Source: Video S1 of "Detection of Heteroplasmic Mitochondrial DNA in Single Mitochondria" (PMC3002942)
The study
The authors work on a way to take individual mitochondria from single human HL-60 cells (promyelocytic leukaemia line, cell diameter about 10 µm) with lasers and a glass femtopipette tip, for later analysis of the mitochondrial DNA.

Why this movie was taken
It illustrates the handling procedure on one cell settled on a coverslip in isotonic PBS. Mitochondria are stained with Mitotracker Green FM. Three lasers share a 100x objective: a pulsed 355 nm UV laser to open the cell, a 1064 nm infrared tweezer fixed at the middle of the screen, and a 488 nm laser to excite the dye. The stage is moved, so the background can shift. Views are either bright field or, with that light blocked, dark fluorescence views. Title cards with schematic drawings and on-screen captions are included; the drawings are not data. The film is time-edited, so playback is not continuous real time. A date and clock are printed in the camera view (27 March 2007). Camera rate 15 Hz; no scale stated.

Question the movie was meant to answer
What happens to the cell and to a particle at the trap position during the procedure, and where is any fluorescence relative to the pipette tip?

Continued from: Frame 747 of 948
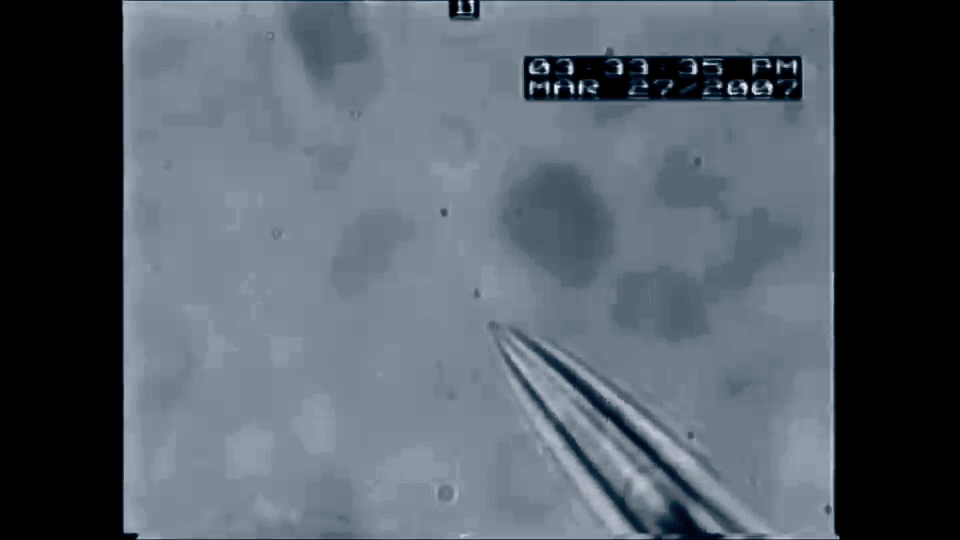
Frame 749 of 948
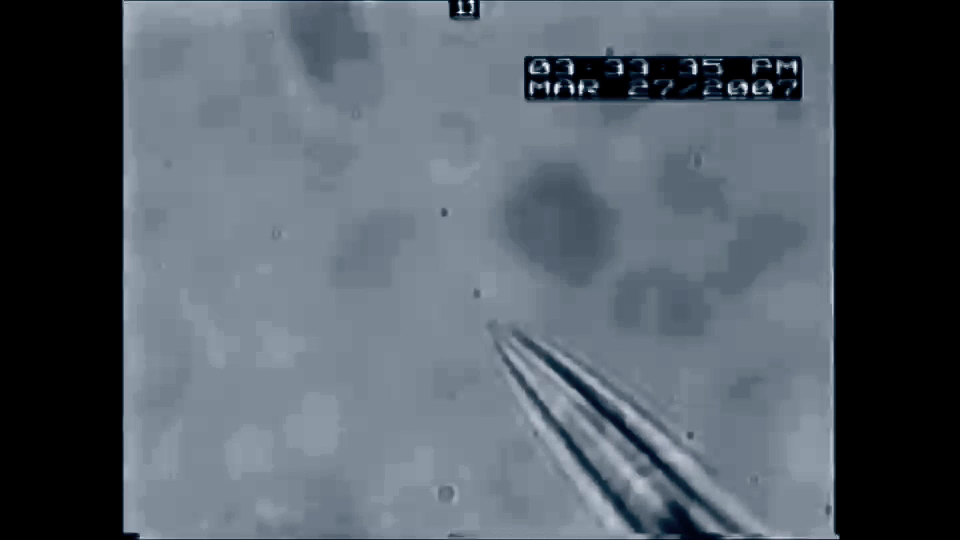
The trapped body, probably a mitochondrion, shows no visible response. The glass tip holds its position just short of the trap within the same clock second, and nothing enters it or streams past it, so this brief pause shows neither strong flow nor uptake.

The dark dot at the end of the tip looks slightly fainter, but this is no larger than the frame-to-frame flicker and isn't evidence that an organelle was drawn in. The small speck near the trap hasn't moved either, but it and the blurred bodies have stayed fixed throughout, so its stillness doesn't show that the mitochondrion is still held. Where the organelle is now, in the trap, at the glass or lost, still depends on a Mitotracker view.

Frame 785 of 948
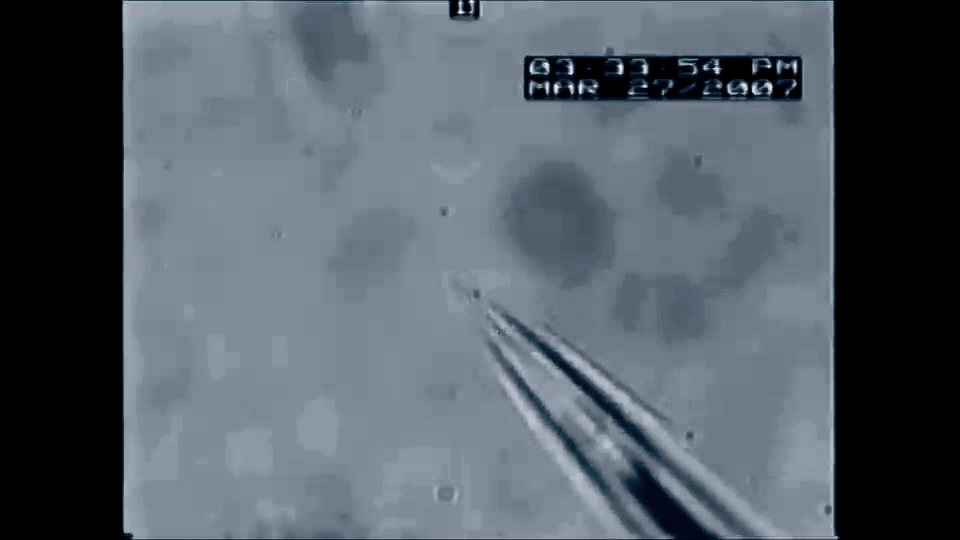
The trapped body, probably a mitochondrion, is now reached by the glass: the tip's end comes to lie on the place where the Mitotracker spot shone in the first dark view. The tip creeps forward by about 1 µm in small steps over about three clock seconds. After a sixteen-second cut it has slid roughly another micrometre along its own axis. Uptake, if it happened, was not recorded.

Just after the cut a darker, more distinct dot with a pale surround sits at the tip's end, within about a quarter of a micrometre of that earlier spot. It could be the organelle at the mouth, but a dot has ridden with the glass since the approach, so the mouth in sharper focus is as likely. Within the same clock second it fades to a pale, irregular feature while the glass walls blur, which fits a change in the tip's height or focus better than a particle being swallowed.

With the opening this close, even weak suction or capillary filling could probably pull a soft organelle from the trap, but glass crossing the beam could also distort the trap and let it slip out or stick to the wall. The fixed speck now overlies the glass and could be mistaken for a captured organelle, so Mitotracker signal must decide.

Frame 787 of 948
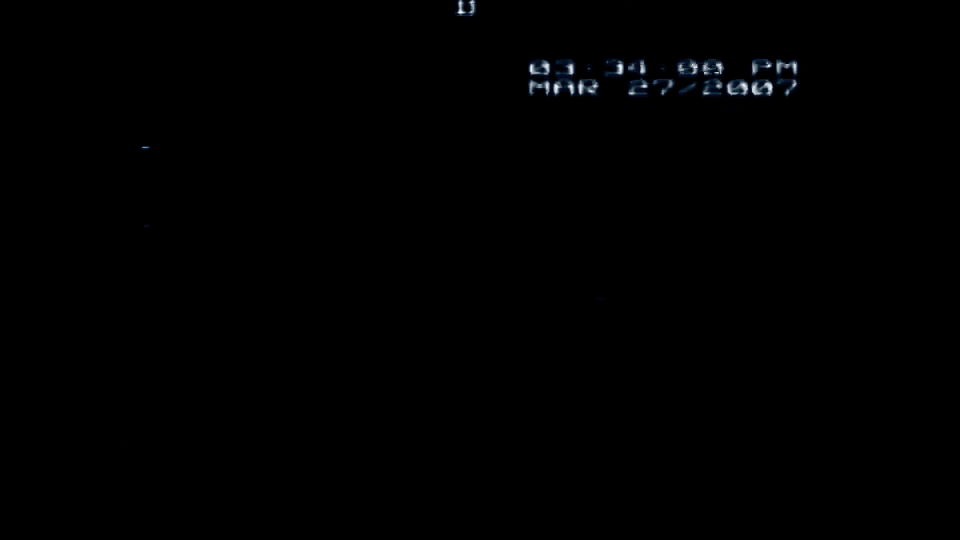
The trapped body, probably a mitochondrion, has reached its second identity test, now with the glass tip overlapping the trap, but no Mitotracker signal shows yet. The bright-field light has been blocked across a cut of several clock seconds, and neither the trap nor the tip region gives any signal. The one small bright mark far from both resembles the camera defect in the earlier dark view.

This darkness doesn't mean the organelle is lost. In the first dark view the signal appeared only later and then switched on and off, so the 488 nm laser is probably still off here. The glass itself is also invisible, so any later spot must be placed against the tip's last bright-field position, which could have changed during the cut. A spot displaced from the trap along the glass would favour uptake, while one still at the trap would leave holding, adhesion and entry at the mouth hard to separate.

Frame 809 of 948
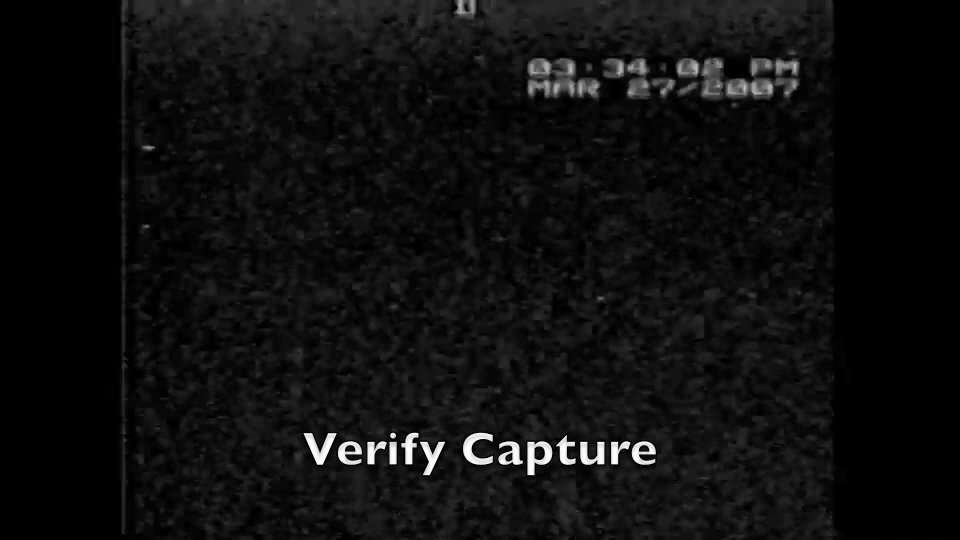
The trapped body, probably a mitochondrion, still gives no Mitotracker signal, so its capture by the glass tip remains untested. Over about two clock seconds the whole dark view becomes grainier and slightly brighter, yet no compact spot emerges at the trap or along the tip's last known position. Because the rise is spread across the field and accompanied by noise, it is probably increased camera gain rather than dye leaking from a ruptured organelle. The few points that persist, including a faint one off to one side of the trap, were already present and stay fixed, so they are probably camera defects.

With higher gain, even a bleached or weakly stained mitochondrion should be easier to detect once 488 nm light reaches it. The lack of a spot therefore most likely means excitation is still off, although loss of the organelle during the cut isn't excluded. The caption "Verify Capture" states the aim, not a result.

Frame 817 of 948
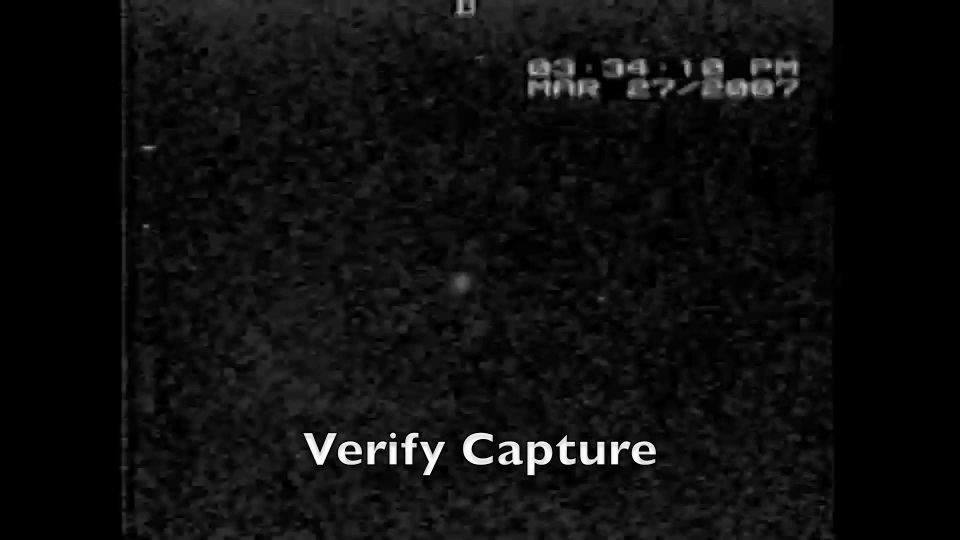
The body, probably a mitochondrion, has survived the tip's approach as one compact Mitotracker-positive spot, lighting up within half a micrometre of where the end of the glass was last seen. That place is also the trap, so holding in the trap, adhesion outside and entry at the mouth remain unseparated. The signal supports the earlier darkness being excitation off, and makes loss during the cut unlikely. A diffuse glow rises with the spot, strongest to one side, and could be scattered 488 nm light or out-of-focus dye, showing that the excitation is probably uneven across the view. The signal staying compact argues against gross rupture, though dye bound to proteins says little about membrane potential or mtDNA.

After an eight-second cut, the spot has shifted by less than its own width while the camera defects stay fixed, so the organelle itself probably moved. A slight move of the tip could have carried it, but movement within a disturbed trap fits too. Spot and background are both dimmer, so bleaching isn't established.

With the glass invisible, the signal should next be followed as the tip moves.

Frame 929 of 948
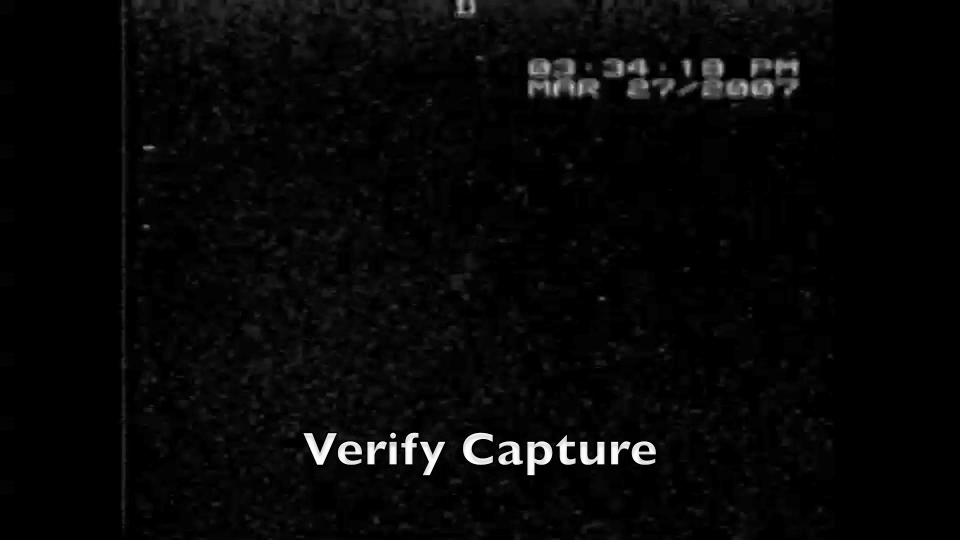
The Mitotracker-positive body, probably a mitochondrion, now leaves the trap position and returns again and again, so the fixed trap isn't what controls it. After about two seconds at rest, the spot travels some 2.5 µm straight along the line of the glass tip, comes back slightly past its start, and repeats this over about 1.8 µm. It then swings about 1.5 µm at right angles to that line, first to one side and then to the other, returning each time. Camera defects stay fixed. A free organelle driven by Brownian motion or flow would not trace two perpendicular lines through one resting point, so it is probably carried by the glass as the tip is moved deliberately. This is the best evidence so far for capture, and it weakens my earlier idea of slight movement within a disturbed trap. With the glass invisible, an organelle inside the mouth and one stuck outside would move alike.

The signal at the resting place falls to roughly half, which suggests some bleaching under 488 nm light, and nearly vanishes at the end. Yet the spot shines brighter than at the start when the last swing takes it toward the side where the background glow was strongest. Uneven excitation or height above focus therefore explains much of the change, and the organelle still holds ample dye in a compact body.

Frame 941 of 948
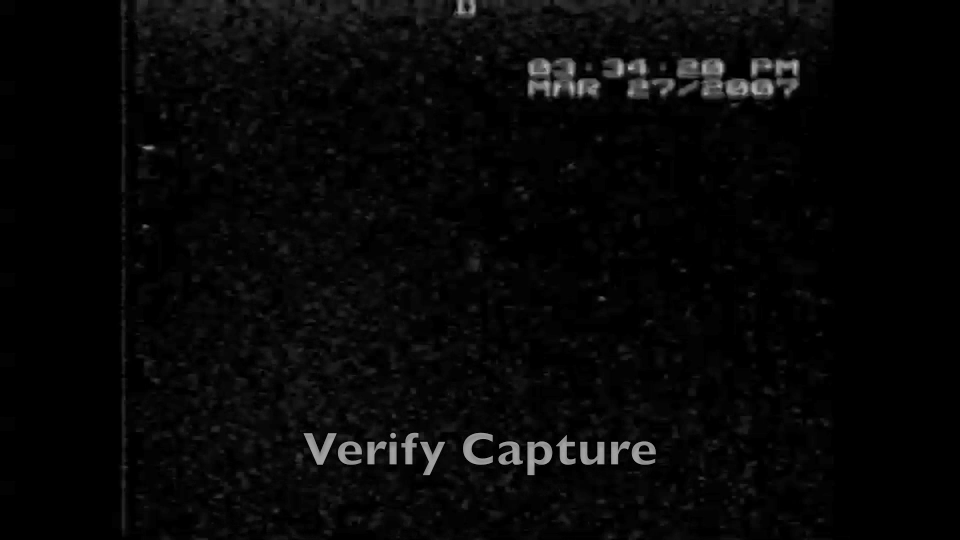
The Mitotracker-positive body, probably a mitochondrion, is still being moved rather than lost. Over about one clock second its faint trace passes through the resting place, runs out some 2 µm to the side along the same crosswise line as before, and starts back. It drops almost into the noise at the far end and then becomes compact and brighter again as it returns. The faintest positions are uncertain, but the path fits the earlier swings, so the organelle is probably still carried by the unseen glass tip.

Recovery on the way back shows that the near-disappearance isn't bleaching, which would not reverse this quickly. The dim side is the one where the background glow is weakest, so weaker 488 nm excitation, or the organelle leaving the focal plane, explains it better. Its dye, and probably its matrix proteins, therefore remain in one body.

Repeated following of the glass supports capture by the tip, but entry into the opening can't be separated from adhesion outside. Simultaneous bright-field and fluorescence views, or recovery of mtDNA from the tip, would test this better.

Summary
An HL-60 cell's membrane and actin cortex normally enclose organelles tied to its cytoskeleton. A local UV wound should let loose ones escape, and an infrared trap can hold any small refractile body, so Mitotracker must identify it.

After the drawn plan, the cell appeared at 03:32:21 as a compact, granular body. Reportedly opened soon afterward, it neither collapsed nor emptied; most changes in its rim came with refocusing. A small free body lay outside it, was carried to the trap by the stage, then shifted independently of the cell and stayed at the trap as the cell began to leave.

At 03:32:50 the dark view showed no signal. A compact Mitotracker-positive spot then flashed at the trap, probably a released mitochondrion. The glass tip reached that place by 03:33:54. In the last dark views the spot went out and back twice along the line of the tip, then from side to side across it, and was still moving and compact at 03:34:20. The organelle was probably carried by the glass.

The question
The movie answers most of it. The cell survives the reported wound as one body while losing little visible material (frames 387–641), though neither the pulse nor any organelle crossing the membrane was seen. In bright field a particle approaches the trap with the cell (frames 535–567) and then parts from it there (frames 573–599). Frames 669–701 show Mitotracker signal at the trap, so a mitochondrion was probably held.

Relative to the tip, fluorescence appears within half a micrometre of the last visible end of the glass (frames 781–817), then moves along and across the tip's axis by about 1.5–2.5 µm and returns (frames 845–941). This supports attachment to, or capture by, the tip. The glass is invisible in dark views, so inside and outside can't be separated.

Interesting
1. The wounded cell kept its shape and most of its contents, but a pale, organelle-free contour about 2–3 µm wide stood on one side by frames 609–615, where none was seen at frames 403–419. It may be a bleb raised after the wound, while cortex and cytoskeleton limited the loss. Confidence is low to moderate because focus changed. Membrane and actin dyes, plus propidium iodide entry with and without calcium, would test leakage and resealing; in other cells calcium entry closes wounds in under 30 seconds (PMC4814109).

2. Large ring-edged bodies stood out in the wounded cell (frames 511–597). They could be swollen organelles, vacuoles or blebs formed as saline entered, but similar bodies were already seen at frames 415–441 as the focus swept the cell, so they may not be a response to the wound. Confidence is low. Confocal stacks before and after wounding, with lysosome, ER and mitochondrial markers, would separate these.

3. The captured body stayed compact while its brightness changed with position (frames 817–947). Signal at its resting place fell to about half, suggesting some bleaching, yet it outshone its starting level at frame 921 and recovered after almost vanishing near frame 935, so uneven excitation or focus matters too. Confidence is moderate for a mitochondrion and low for its health, because Mitotracker Green labels mitochondria regardless of membrane potential and such dyes can pass to other structures (PMC13030966). TMRM would report membrane potential, a matrix fluorescent protein would report leakage, and nucleoid labelling or single-organelle PCR would test mtDNA. Even illumination at varied 488 nm exposure would separate bleaching from position.

